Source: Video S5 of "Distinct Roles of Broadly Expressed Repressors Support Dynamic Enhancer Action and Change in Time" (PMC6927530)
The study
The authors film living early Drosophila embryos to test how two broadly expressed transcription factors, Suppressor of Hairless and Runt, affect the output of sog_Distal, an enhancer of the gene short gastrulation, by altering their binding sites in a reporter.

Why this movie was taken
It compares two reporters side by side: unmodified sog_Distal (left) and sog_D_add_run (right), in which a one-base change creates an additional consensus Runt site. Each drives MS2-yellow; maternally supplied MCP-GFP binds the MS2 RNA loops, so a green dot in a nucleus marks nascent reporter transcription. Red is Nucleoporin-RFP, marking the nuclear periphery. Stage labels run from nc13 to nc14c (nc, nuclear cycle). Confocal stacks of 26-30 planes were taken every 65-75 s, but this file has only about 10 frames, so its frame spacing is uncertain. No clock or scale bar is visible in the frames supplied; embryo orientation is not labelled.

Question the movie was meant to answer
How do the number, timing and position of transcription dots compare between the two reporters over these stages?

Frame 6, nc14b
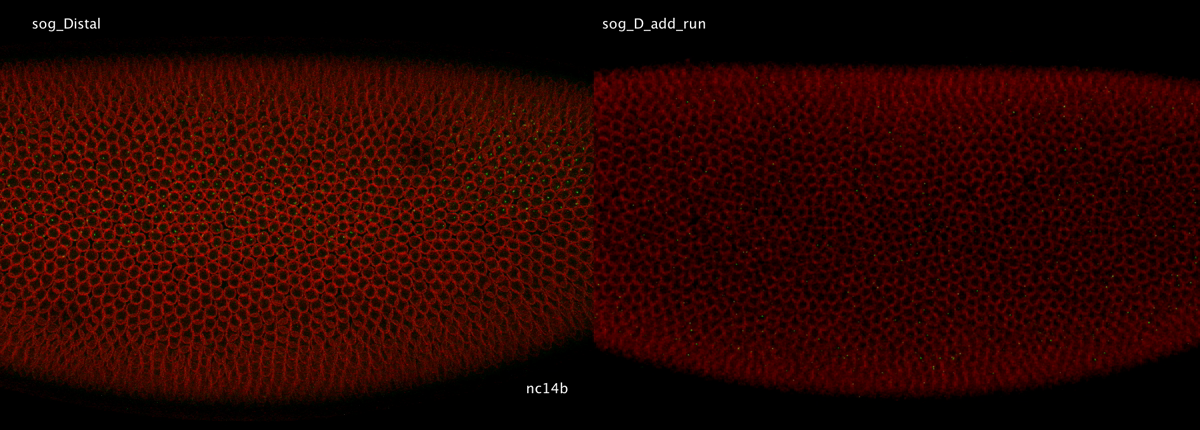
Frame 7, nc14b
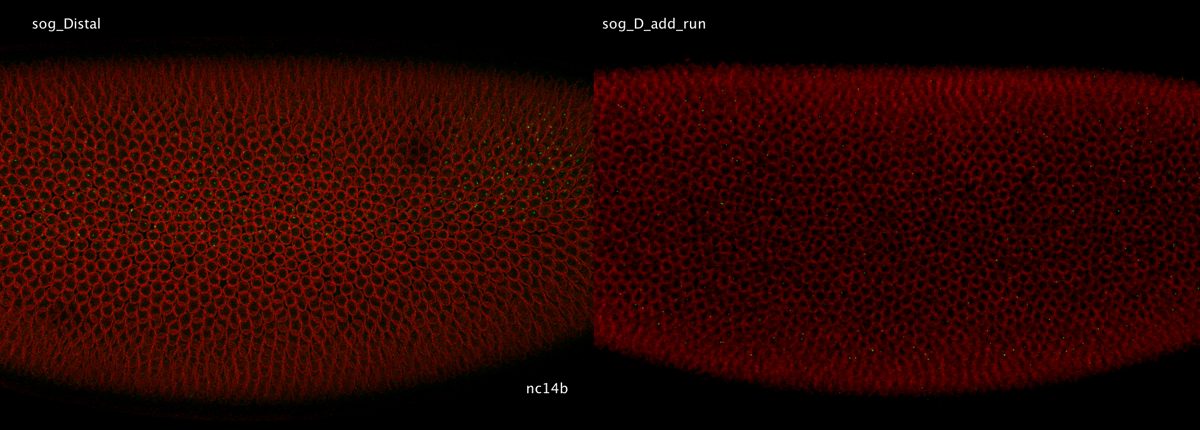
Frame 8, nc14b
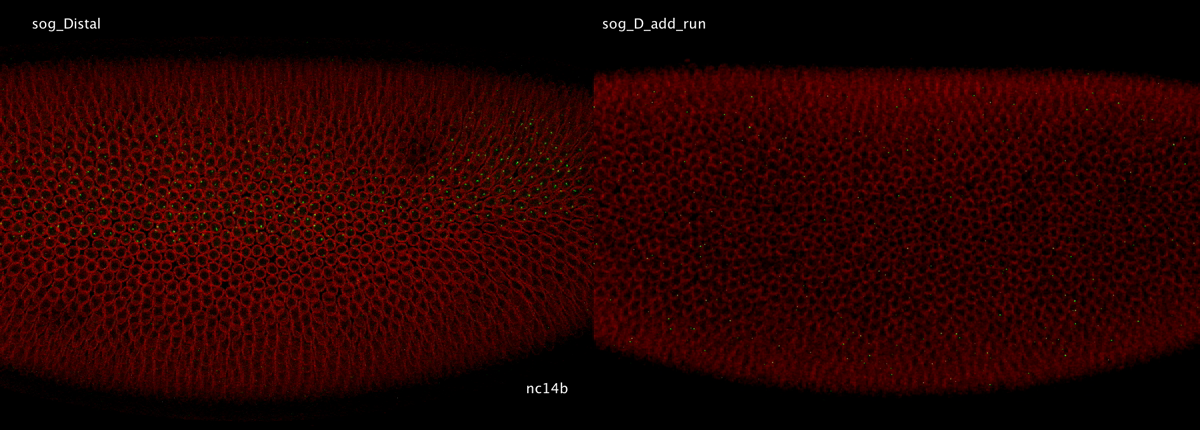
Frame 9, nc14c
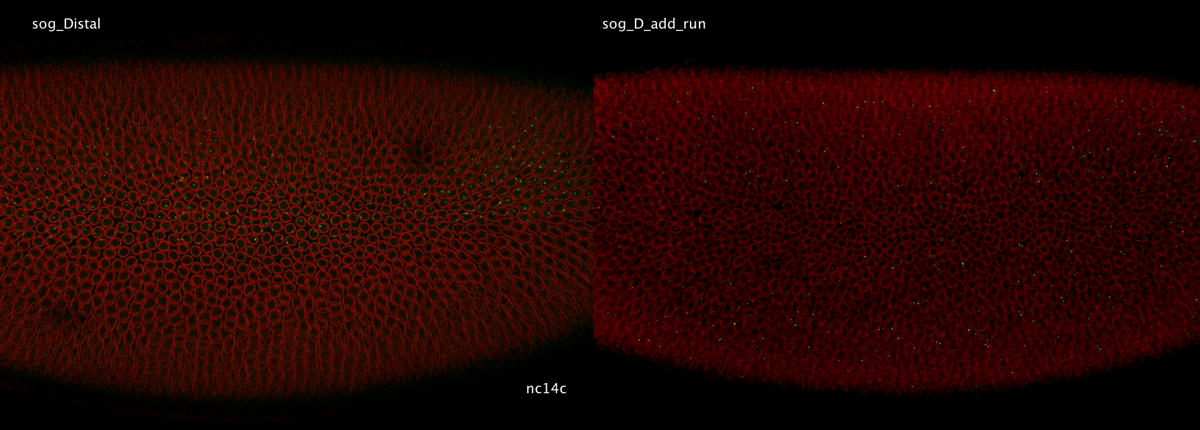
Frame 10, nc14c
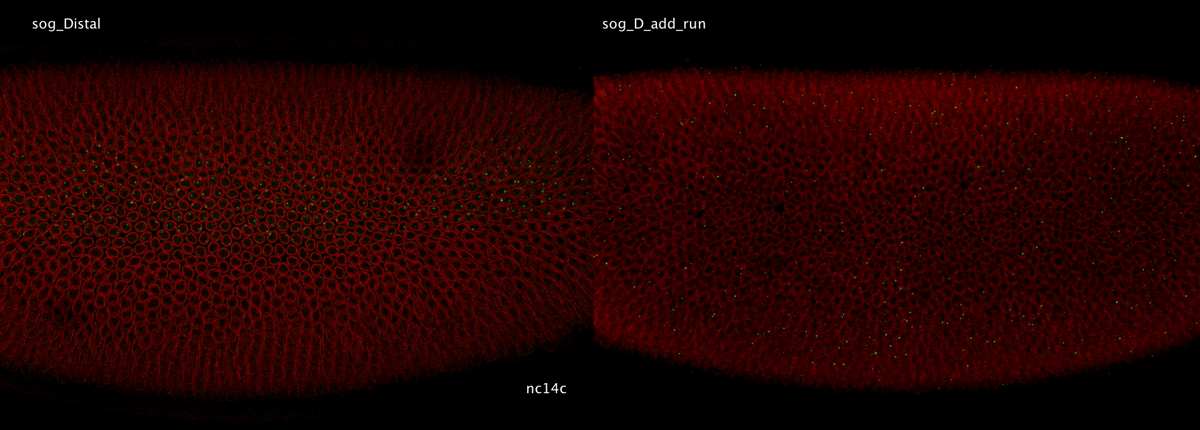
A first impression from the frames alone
Late sog_D_add_run firing is scattered over the surface, with no dorsoventral band. Seen: from nc14b, MCP-GFP dots appear over most of the visible surface and increase through nc14c. They favour both flanks by the end, but the middle is not empty and no sharp edge forms. Established: endogenous sog forms limited lateral bands, excluded from presumptive mesoderm and dorsal ectoderm. A projection of roughly half the circumference should therefore include a substantial silent territory, as it does for sog_Distal. Inference: the added Runt site may do more than delay firing. It may loosen spatial limits, for example because late-activating Runt, perhaps with Opa, supports firing where Dorsal is low or Snail is present. Alternatively some dots may not be nascent transcripts, or the domain may be sparse rather than widened.

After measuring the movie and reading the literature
Scattered late green specks ignore the nuclei
In the one embryo filmed with the extra Runt site, green specks do appear all over the surface late in the movie, but in the middle of the embryo they show no preference for nuclei and do not recur from frame to frame as the control embryo's transcription dots do, so the movie gives no good evidence that the reporter fires outside its normal band.

The first reader is right about what is visible. In the one sog_D_add_run embryo, green specks are almost absent through nc14a, jump to 248 at the first nc14b frame and reach 357 in the last nc14c frame. They cover the visible surface, with a mild flank preference that becomes close to uniform after correction for curvature. The sog_Distal embryo beside it has a compact band with a sharp lower edge.

Whether these specks are transcription could not be tested properly: there are no raw stacks, no embryo with MCP-GFP but no MS2 reporter, and no second add_run movie. Two substitutes were run. First, a nascent MS2 focus should sit inside a nucleus. Across five frames, 411 mid-field add_run specks have no net nuclear preference, while 1,622 sog_Distal dots do. Nuclear centres in the add_run embryo recur between frames, and simulated intranuclear dots would have scored clearly. Second, active nuclei should often recur. In mid-field, 21 of 253 add_run specks recur (8%, chance 9%) against 707 of 1,008 in sog_Distal (70%, chance 31%). About 10% of all mid-field specks, or 25-30% of bright ones, could still be nuclear (inference).

Several results cut the other way. Outside the middle, bright add_run specks recur slightly above chance, 96 of 405 (24%, chance 20%), so some real flank foci are possible. Specks are confined to the embryo and appear when the paper says the reporter switches on. The paper's nuclear-filtered counts are similar to my raw counts. The control embryo has far fewer out-of-band specks, which background must explain by imaging or display differences. The sharp shape of the specks proved uninformative. The source of the specks remains unknown.

The paper reports late onset and reads it as Runt becoming an activator. It excludes non-nuclear dots and notes false positives at weaker thresholds. Its processed nc14c still shows a lower domain and a nearly empty upper half, unlike this movie; embryo identity and view are not stated. No add_run width is plotted. The nearest related paper opened finds that mutating Opa sites removes late sog_Distal output while ventral repression remains. A published MS2 protocol describes false-positive spots.

Conclusion: the scatter is in the pixels, but for the middle of this one embryo it does not behave like nascent transcription. Loosened dorsoventral limits are not supported; a sparse, normally placed flank signal mixed with background remains possible.

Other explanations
1. Loosened dorsoventral limits through the added Runt site: about 5%. For: specks in the middle from nc14b; by eye the paper's heat-shock-run embryos show broad reporter and sog staining at nc14b (Figs S1B, S3L). Against: 411 mid-field specks lack nuclear preference; Fig. 3E nc14c shows a lower domain with a nearly empty upper half. Cause untested.
2. A sparse, normally placed flank domain mixed with background specks: about 35%, compatible with the claim kept, which concerns the middle. For: flank excess, bright flank specks recur 96 of 405 vs 20% (z=3.1), Fig. 3E. Against: low-flank specks have no nuclear preference (-0.03, CI -0.10 to 0.05, n=440), though nuclei there are poorly resolved.
3. True foci in short bursts: explains poor recurrence but not lack of nuclear preference; about 5%. The two panels' frame spacing is unknown.
4. Projection or registration hiding nuclear position: a constant lateral shift was scanned and not found; variable shifts or depth mixing cannot be excluded without stacks; about 10%.
5. Source of background (noise peaks, GFP aggregates, released transcripts, autofluorescence): untested; embryo confinement disfavours camera noise alone.

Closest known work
PMC6927530 (source, opened): reports the late onset and the need to exclude non-nuclear dots; nothing on add_run spatial limits in the passages read. PMC7417190 (opened): Opa supports late sog_Distal from nc14C, ventral repression kept in the Opa-site mutant; no add_run result in passages read. PMC7982776 (opened): MS2 protocol listing false-positive spots as a known problem; same kind of artefact. PMC11545809 and PMC12610212: search results only, not opened. Left as new: nothing biological; only a caution that the displayed add_run specks in this movie fail nuclear and recurrence tests in mid-field.

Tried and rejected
Raw red contrast at dots: dropped, dots leak into red through video coding; replaced by ring and median-filtered measures. First recurrence test searched 15 offsets for the signal but not for the null; at 7 px it put add_run above the largest shifted control in 3 of 4 pairs. Redone with matched searches in a check: middle at chance, flank slightly above. Speck sharpness: dropped as evidence. Other movies as nuclear controls: fail on real bands. Constant misregistration: not found; best of 625 offsets 0.14-0.18, not at zero.

